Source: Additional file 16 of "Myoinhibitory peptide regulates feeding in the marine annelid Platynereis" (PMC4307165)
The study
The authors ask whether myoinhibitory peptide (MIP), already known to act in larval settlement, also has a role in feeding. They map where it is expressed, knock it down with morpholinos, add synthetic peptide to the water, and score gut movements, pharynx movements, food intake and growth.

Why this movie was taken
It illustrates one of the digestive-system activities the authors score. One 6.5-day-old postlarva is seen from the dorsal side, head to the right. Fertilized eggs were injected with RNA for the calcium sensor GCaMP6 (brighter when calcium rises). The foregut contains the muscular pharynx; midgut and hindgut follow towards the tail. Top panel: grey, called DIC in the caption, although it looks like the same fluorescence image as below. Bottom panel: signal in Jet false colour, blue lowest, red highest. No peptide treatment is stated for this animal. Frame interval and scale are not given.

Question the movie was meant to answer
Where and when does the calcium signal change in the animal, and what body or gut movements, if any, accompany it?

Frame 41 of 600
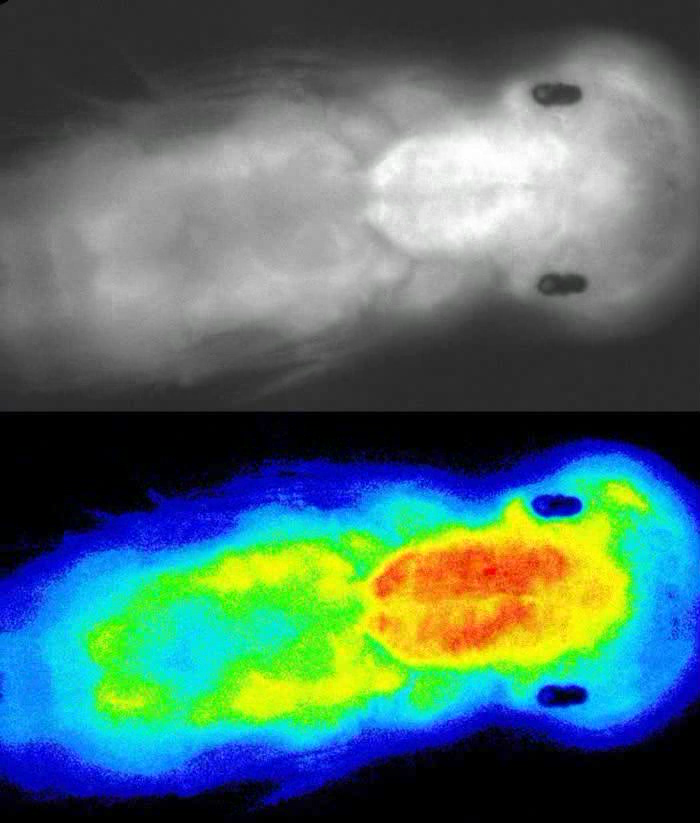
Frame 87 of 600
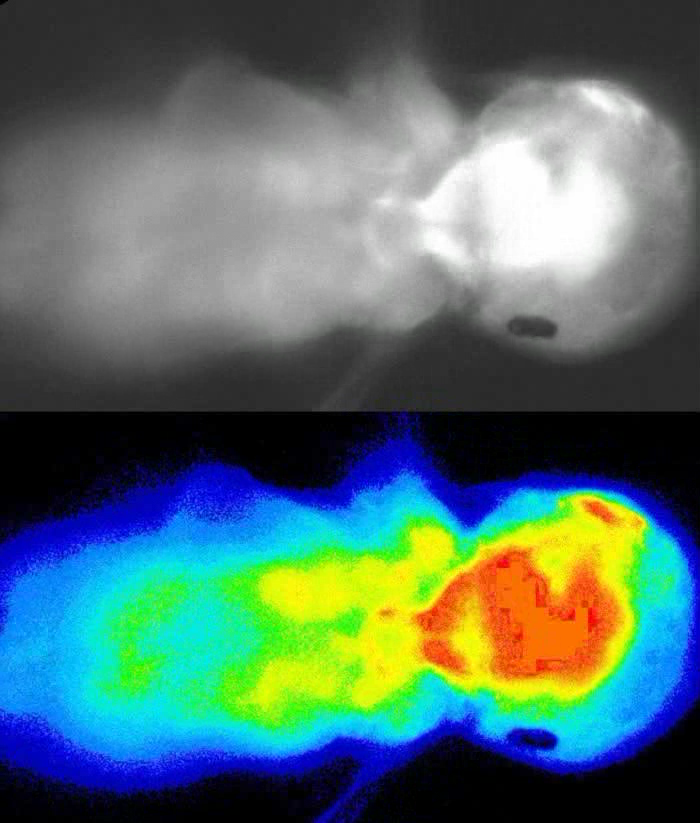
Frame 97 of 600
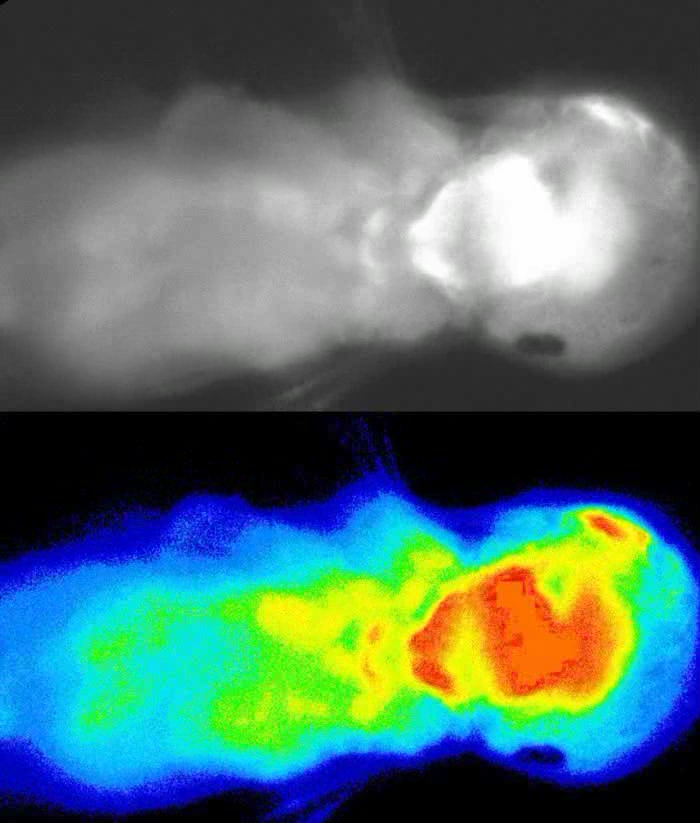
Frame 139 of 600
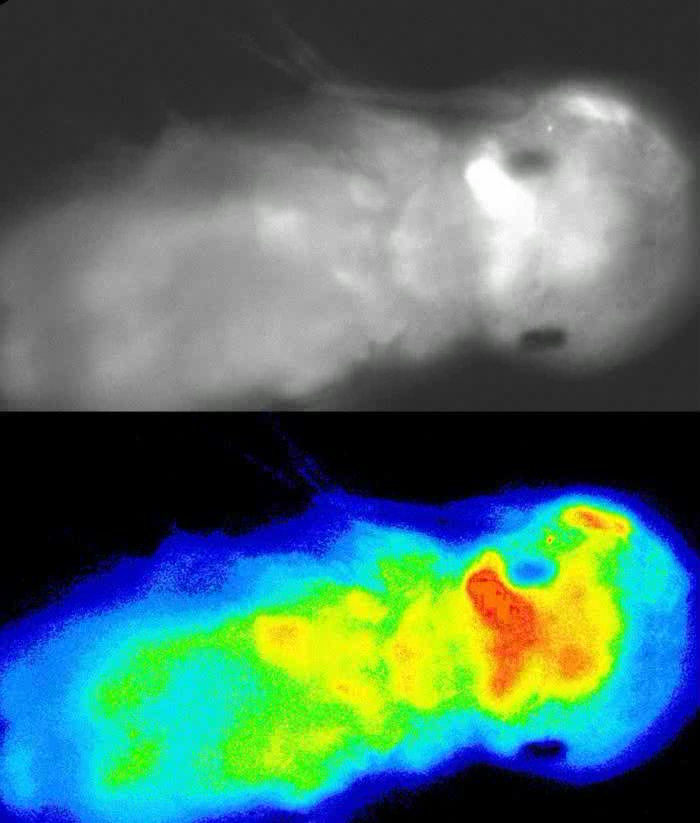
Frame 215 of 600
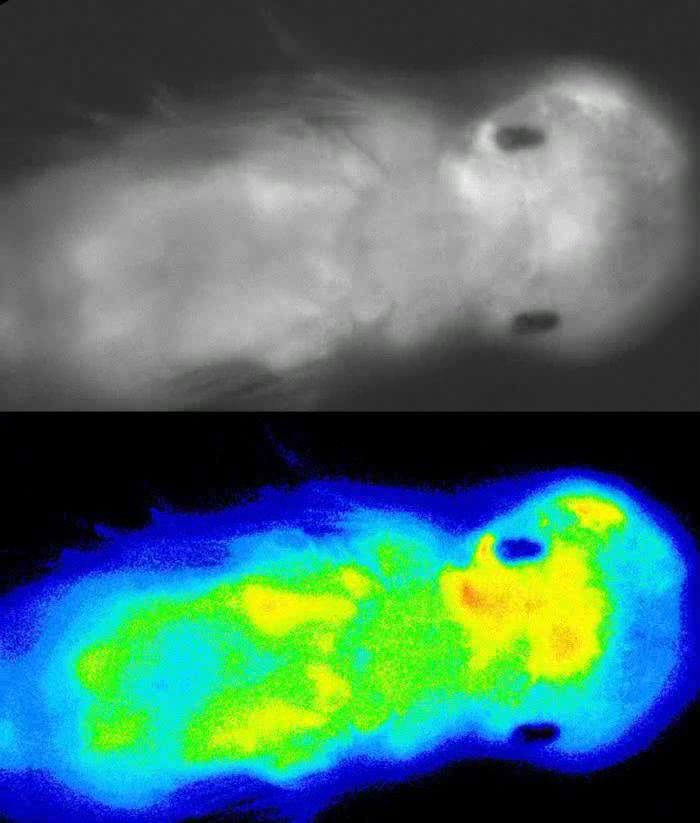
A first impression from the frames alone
Pharyngeal calcium rises before the large body twist and forward slide in all three strong bouts. Seen: calcium is high by about frames 30, 378 and 432, whereas the large twists come at about 65, 382-384 and 440-447. A smaller trunk jerk already accompanies the onset of bout three. The pharynx's rear then moves toward the eyes by a third to nearly half of the eye spacing, and this later reverses. The delay is long in bout one and short in three and four, so it is not a fixed lag. Inference: a shared command with a higher threshold for body wall, or sensory feedback from an active pharynx, could recruit the trunk. Body-wall calcium itself is not resolved, so the true neural order is unknown.

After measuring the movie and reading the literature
Worm's throat activates before its body twists
In one young marine worm, calcium in the throat muscle rose before each of three large body twists, but smaller movements began at nearly the same time as the calcium, and the twists came with a forward slide of the throat that probably belongs to ordinary throat extension.

A young Platynereis feeds by contracting a muscular pharynx and pushing it forward. The first reader saw pharyngeal calcium rise before the body twists. The tests that would explain this, body-wall calcium and more animals, cannot be run here, so only the order of events in one animal is judged.

That order holds in 3 of 3 strong bouts. Calcium starts at frames 26, 374 and 428; the large head roll passes threshold at 68, 383 and 444. The onsets are not motion artefacts: the animal is nearly still and the increase is confined to the pharynx. Two weaker bouts, in which the lumen gapes, have no large roll. The pharynx rear advances by 0.36-0.44 of the eye spacing and returns. With three events the association is only suggestive: circularly shifting the rolls reproduces it in 4-6% of shifts.

Several measurements weaken "calcium, then body". In bout 1 the roll follows a second calcium rise by about 5 frames. In bout 3 the trunk is displaced by over 20 px only 3 frames after onset. Small eye movements slightly precede calcium in bouts 3 and 4. The weak bout 5 still shifts the trunk by about 40 px. In all 5 bouts eye spacing changes within about two frames of calcium. What is delayed is only the large roll, whose half-maximum comes 1-3 frames after that of the slide in all three bouts. A partial slide at 45-47 had no roll, and the slide is a flat projection that head pitch could exaggerate.

The ordinary explanation is pharynx extension, as the paper calls it. In most related worms protrusion is driven mainly by coelomic pressure and body-wall contraction. A bulb that contracts first and is then carried forward by the body wall would give this sequence. The mechanism is inference: no body-wall calcium is resolved, and difference images during the roll show displacement. Passive tipping by the bulb remains a strong rival.

A shared command with a higher threshold, or sensory feedback, cannot be told apart here. Two other movies lean against a strict pharynx-first rule: in MOESM15 the head pitches before the lumen visibly opens, and in MOESM5 the head twitches without a pharyngeal bout. Neither repeats the test.

The paper shows one calcium frame and counts extensions, with no trace or twist in what I read. I found no published timing. What is left as new is a small timing description from three events in one animal.

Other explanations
1. Passive mechanics: the contracting and shifting bulb tips the head and buckles the trunk, with no separate body-wall command. For: eye spacing follows calcium within about 2 frames in 5/5 bouts and its sign follows lumen state. Against: about 40 frames of high calcium in bout 1 without a large roll. About 0.25; may combine with the leading account.
2. Shared command with a higher body-wall threshold (first reader). For: large roll only in 3 strong bouts. Against: bout 1, the strongest early signal, has the longest delay; bout 5, weak, still moves the trunk; no neural signal. About 0.1.
3. Sensory feedback from the pharynx (first reader). For: variable delay. Against: near-simultaneous bout 3; MOESM15 order; MOESM5 twitch without bout. About 0.05.
4. Coincidence, or general struggling that includes the pharynx. For: n = 3, shift test 4-6%, small movements before onset in bouts 3 and 4. Against: no large roll in the quiet stretches. About 0.1.
5. Focus or motion artefact making the calcium onset: excluded for strong onsets, which are confined to the pharynx while the animal is nearly still; calcium values during the twist are affected.

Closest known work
Nearest opened: PMC13241245 (passages), Glycera pharynx anatomy; says protrusion in most Phyllodocida is driven by coelomic pressure and body-wall contraction. Same: body wall coupled to protrusion. Differs: adult fixed anatomy, no activity or timing. Left as new: the frame-by-frame order of pharyngeal calcium, slide and twist in 3 events of 1 Platynereis postlarva.
PMC6223215 (opened, passages): 6-day Platynereis; calcium in trunk or stomodeal muscle shown as contraction kymographs. Differs: about head sensory cells; no pharynx-to-trunk timing in passages read.
PMC4307165 (opened): source; extension seen with GCaMP, no timing.
PMC12387772, PMC9876572 (not opened, abstracts only): connectome and muscle attachments; leads only.

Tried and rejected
Cross-correlation of calcium rise with movement gave inconsistent lags (40, 14, 23, 15, 2 frames), partly return movements. Slide-versus-roll velocity correlation is good in bouts 3 and 4 (best 0.81 and 0.85 at lags 4 and -1) but only 0.5 in bout 1, where slide-versus-trunk fails (0.35 at lag -5). Trunk centre drifts before bout 1, so eyes were used for its roll. Difference images did not show body-wall calcium; a bright rim near one eye before bout 4's roll could be muscle or movement. Circular-shift test was only suggestive. Searches gave no published timing.

